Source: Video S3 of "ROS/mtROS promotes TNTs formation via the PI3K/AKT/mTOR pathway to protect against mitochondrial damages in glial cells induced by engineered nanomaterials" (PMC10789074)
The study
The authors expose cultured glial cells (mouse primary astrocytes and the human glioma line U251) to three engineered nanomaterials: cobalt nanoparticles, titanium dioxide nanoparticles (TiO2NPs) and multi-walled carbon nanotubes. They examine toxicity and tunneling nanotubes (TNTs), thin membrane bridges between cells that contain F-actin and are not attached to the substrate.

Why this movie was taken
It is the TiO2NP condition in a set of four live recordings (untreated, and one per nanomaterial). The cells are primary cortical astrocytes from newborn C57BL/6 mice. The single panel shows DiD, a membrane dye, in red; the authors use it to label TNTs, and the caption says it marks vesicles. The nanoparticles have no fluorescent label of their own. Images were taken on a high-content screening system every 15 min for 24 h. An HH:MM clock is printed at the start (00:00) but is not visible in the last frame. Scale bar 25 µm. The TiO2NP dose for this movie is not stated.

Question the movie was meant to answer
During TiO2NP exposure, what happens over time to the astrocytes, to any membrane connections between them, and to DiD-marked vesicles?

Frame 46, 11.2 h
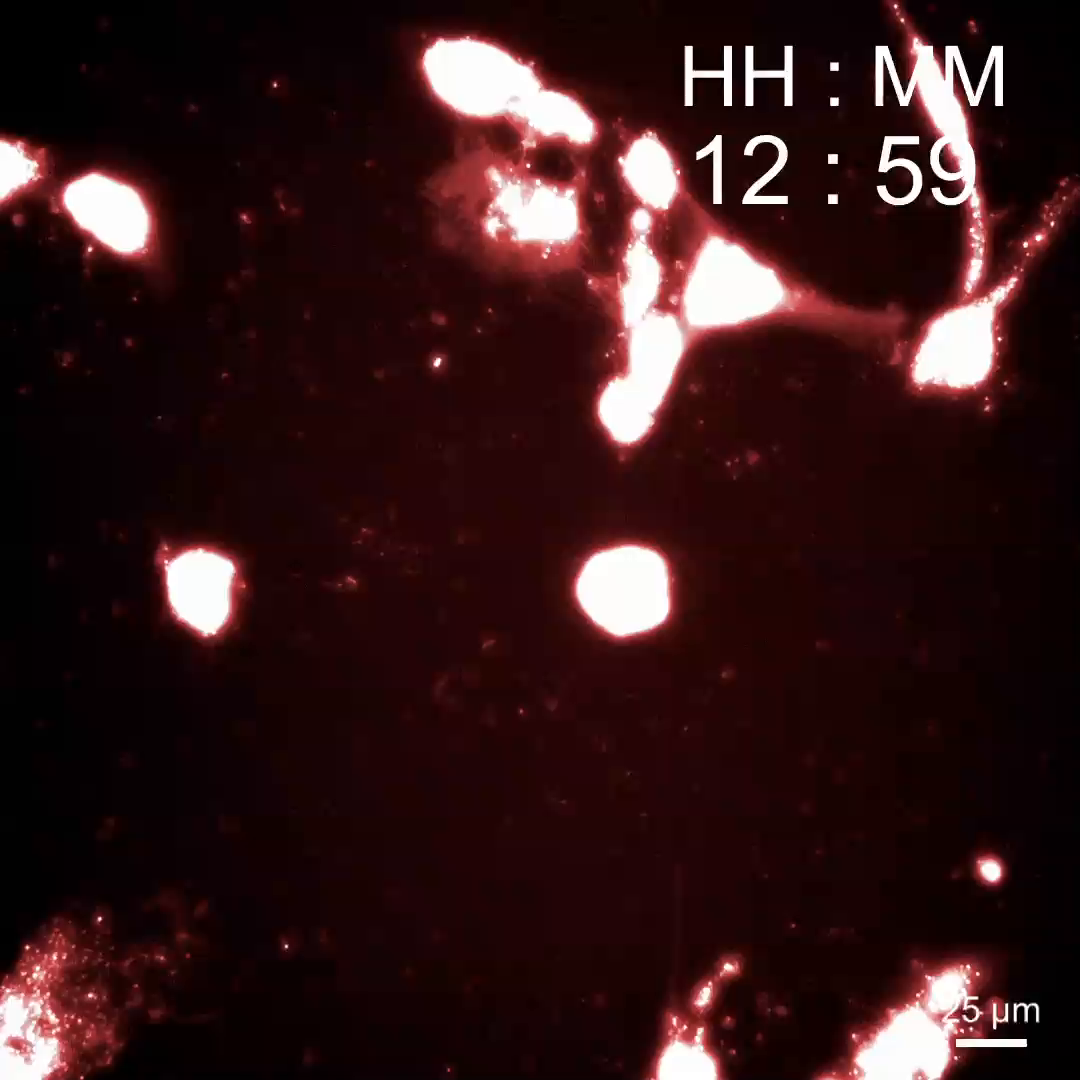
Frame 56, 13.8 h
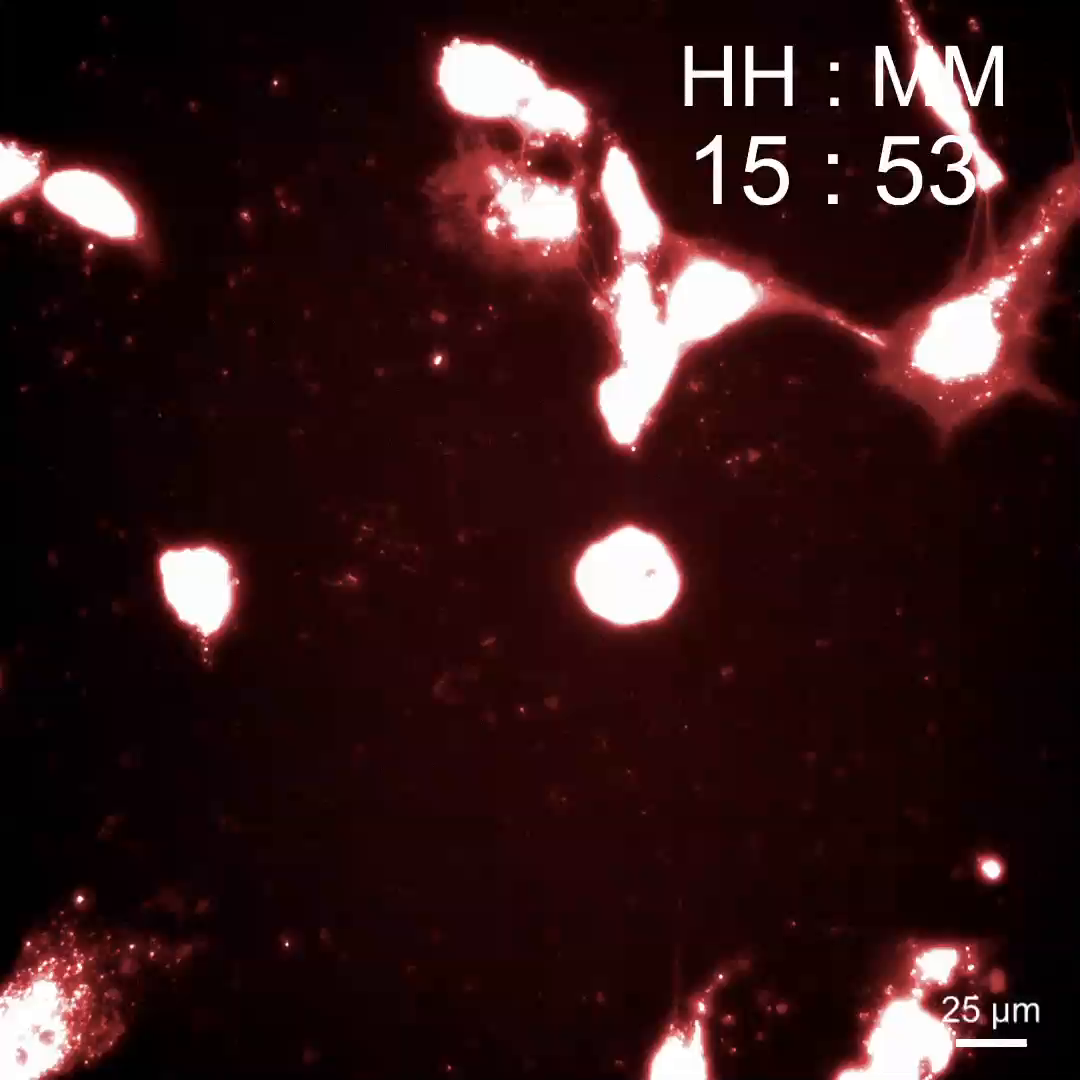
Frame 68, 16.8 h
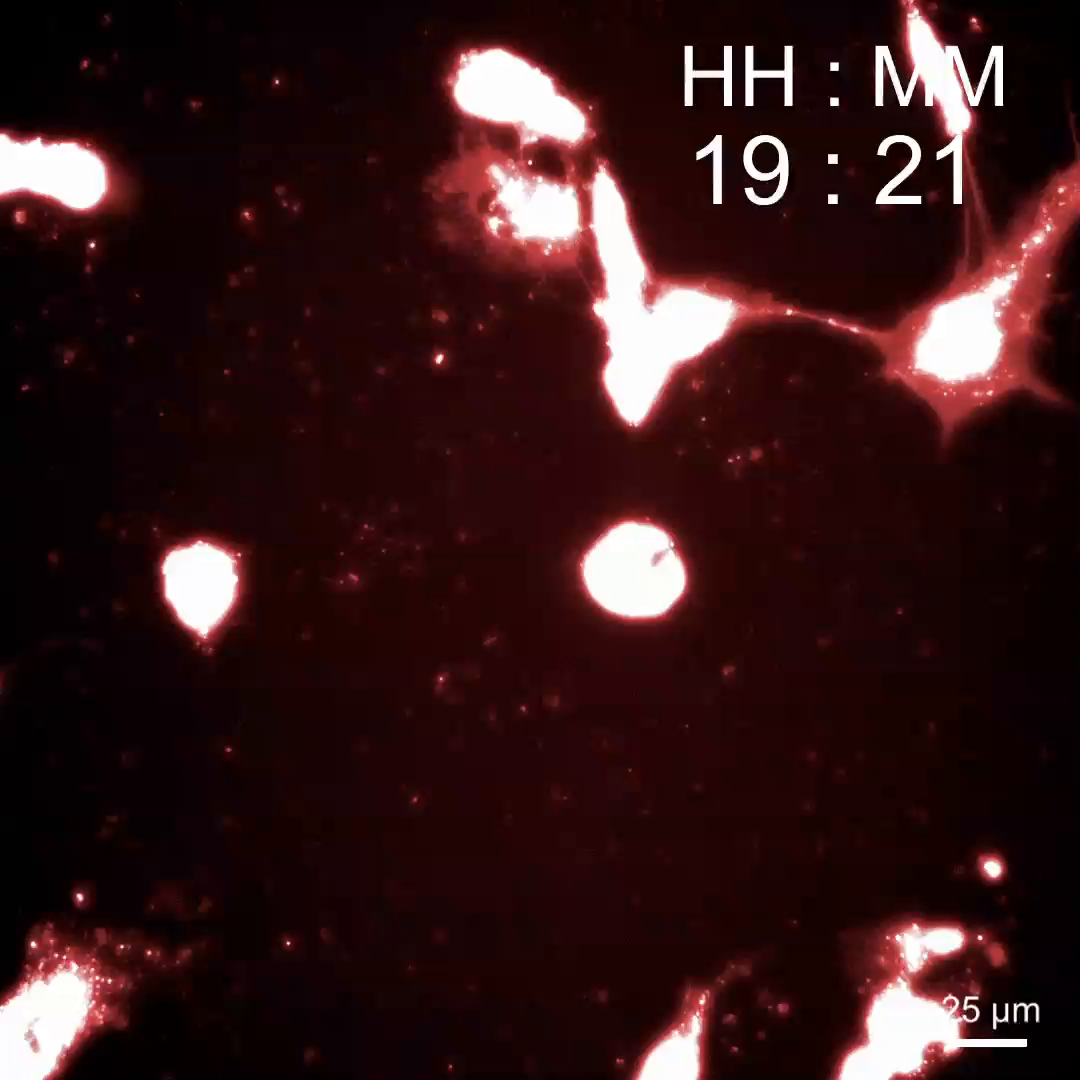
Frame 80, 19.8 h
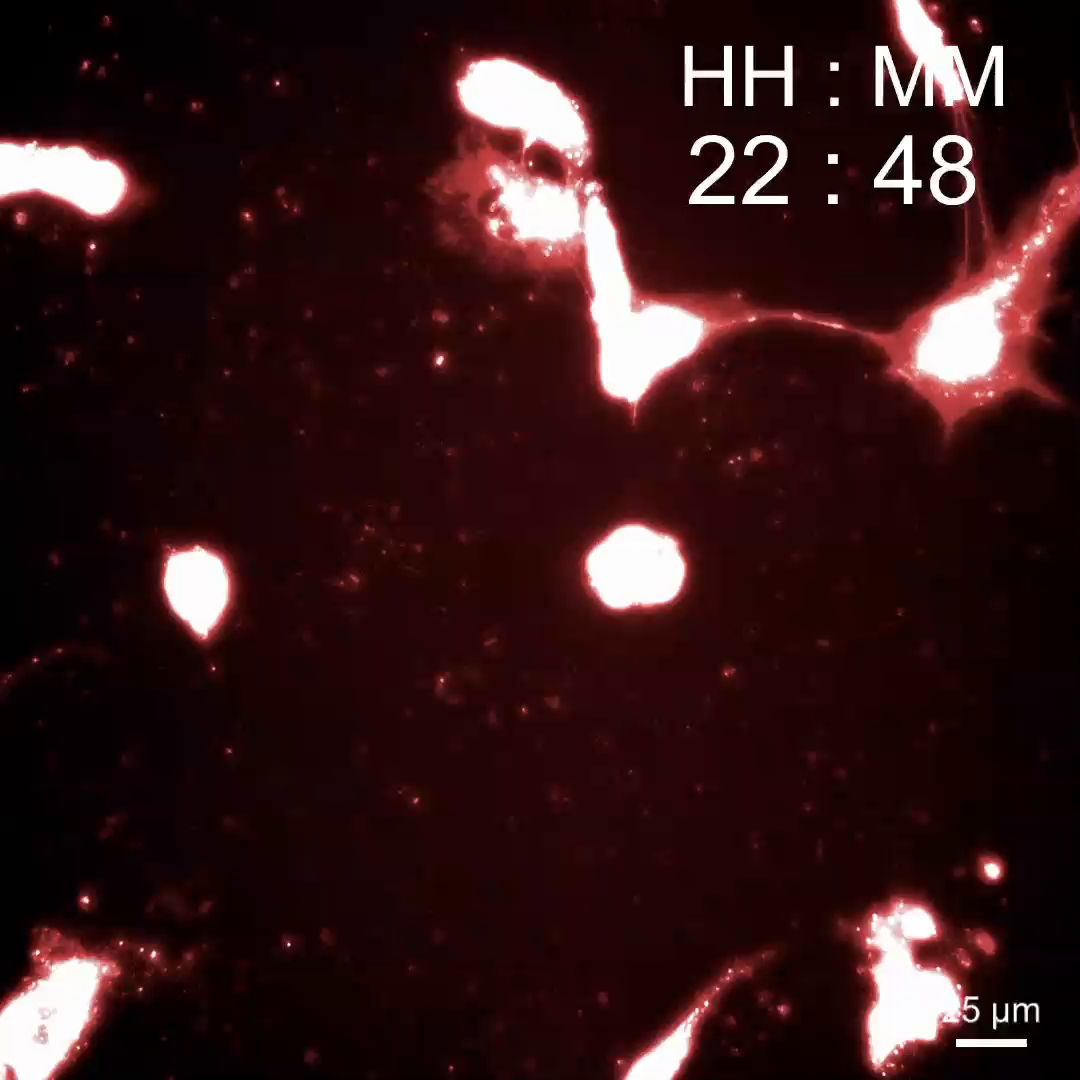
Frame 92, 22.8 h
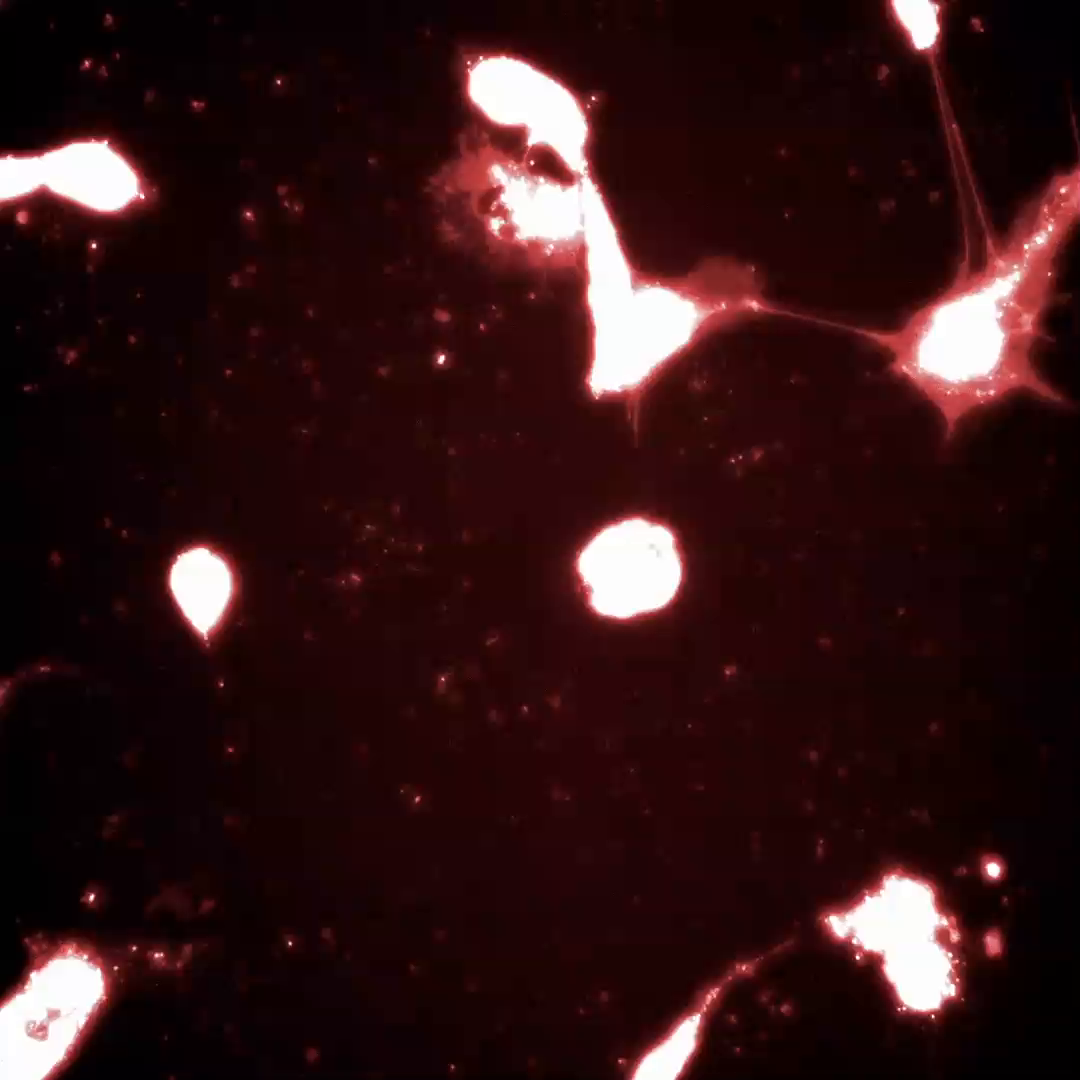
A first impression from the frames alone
Two long strands are drawn out of a former contact and lengthen together without breaking. In the frames, the elongated cell's tail meets the large astrocyte, then retreats. It leaves a pair of fine strands that lengthen from about 30 to 75 µm (earlier notes) and persist for roughly 10 h. TNT formation by separation of touching cells is established elsewhere. Survival at this length implies that both ends stay anchored and that membrane is supplied, perhaps from folds or vesicles in the retreating cell. Substrate-attached retraction fibres look the same here, so TNT identity is inference.

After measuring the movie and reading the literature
Two membrane threads stretch between separating brain cells
In the one event seen, a cultured astrocyte pulled its tail away from a neighbour and two fine membrane threads between them stretched to about 80 micrometres over some 10 hours without breaking, in the way the source paper already describes for cell-to-cell nanotubes.

This is one event: two strands between one pair of astrocytes. Whether they hang free, contain actin or join the two cells cannot be tested in a single-plane membrane-dye movie.

The first reader's observation holds. An elongated astrocyte at the top edge overlaps a large neighbour from frame 1 and keeps contact while the neighbour rounds up. Its tail then withdraws, and by frames 54-55 two fine strands span the gap. The left one grows from about 21 to 81 µm by frame 97, and neither breaks. That is about 10.75 h at 15 min per frame; the printed clock runs fast.

Are they free threads or fibres stuck to the dish? Against 117 static debris spots the field drifts by no more than 2 px, yet the upper strands swing 5-9 px, mostly in the single interval when the tail tip jumps. Those parts are not glued down. Lower down, the left strand sits at one point with a kink for over 30 frames, so an adhesion there is likely. A mixed state fits best. A thin sheet between two edges is not excluded.

Is membrane supplied? Dye per cross-section falls about 30% at one site, rises at another and varies without a steady fall at the third, while length nearly triples. Total signal therefore rises, which suggests supply plus some thinning. The display is non-linear, so this is inference, and the reader's folds or vesicles are a guess.

Survival has precedent. HEK293 TNTs pulled apart tend to break above about 0.5 µm/min, independent of length. Here the mean is 0.085, but one interval reaches about 0.67, so the strands survived one step above that limit.

It does not clearly repeat in three other fields. The untreated contact parts without a strand and a process later grows back; the carbon nanotube neck breaks; the cobalt bridge is thick and single. The same field's mitochondrial movie shows no strands. No treatment effect can be claimed.

The source paper already says astrocytes in contact move apart, 'drawing out membrane tethers', and names this cell dislodgment. Its Fig. 3A shows this very pair, unmarked, beside the boxed bridge; a recent review lists dislodgement as one of two formation routes. What remains new is the measurement of one pair. The result is real and ordinary.

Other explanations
(1) Substrate-attached retraction fibres, about 20% for fully attached fibres. For: retreating tail, pinned and kinked lower left strand. Against: the upper parts swing with the tip. A mixed state, pinned low and free above, fits best. (2) Filopodia grown from the astrocyte to the tail, about 5%: no blind-ending stage seen, but 15 min sampling could miss it. (3) Two edges of one thin sheet, about 10-15%: signal between the strands (about 80-95) exceeds outside background (about 30) at y=200-220; blur and compression of lines about 15-20 px apart could do the same. Not separated. (4) Imaging artefact, under 2%: the strands persist over 43 intervals and move with the cell against static debris. (5) A TiO2 effect: cannot be judged with one field per condition. (1)-(3) overlap with the TNT question, so these are not exclusive shares.

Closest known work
Nearest: PMC10789074 (source, opened): same field, same process; leaves this pair unmarked and unmeasured. PMC9551289 (opened): HEK293 TNTs pulled by cell dislodgement; stable ones lengthen at 0.35±0.08 µm/min, those that break at 0.95±0.37, threshold about 0.5, independent of length. Same: survival under slow pulling. Differs: cell type, 5 min intervals; here one 15 min step of about 0.67 µm/min was survived. PMC13237313 (opened in passages): review giving dislodgement as one of two formation modes. PMC5719970 (opened in passages): human astrocytes sending out TNTs; formation by separation not found there. Left as new: only the length, rate and geometry of this one pair.

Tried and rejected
My earlier claim of level dye per cross-section (row sums) mixed both strands and haze; per-strand measurement shows a fall of about 30% at one of three sites, so it is dropped. My earlier claim that the fastest step stays under 0.5 µm/min is dropped. Whole-field registration for drift was replaced by static debris. Full pinning along the strands: rejected. Mitochondria in the strands: not seen. Repeat in 3 fields: none clear. A local jump in diffuse DiD in the astrocyte at f46-47 was not explained.

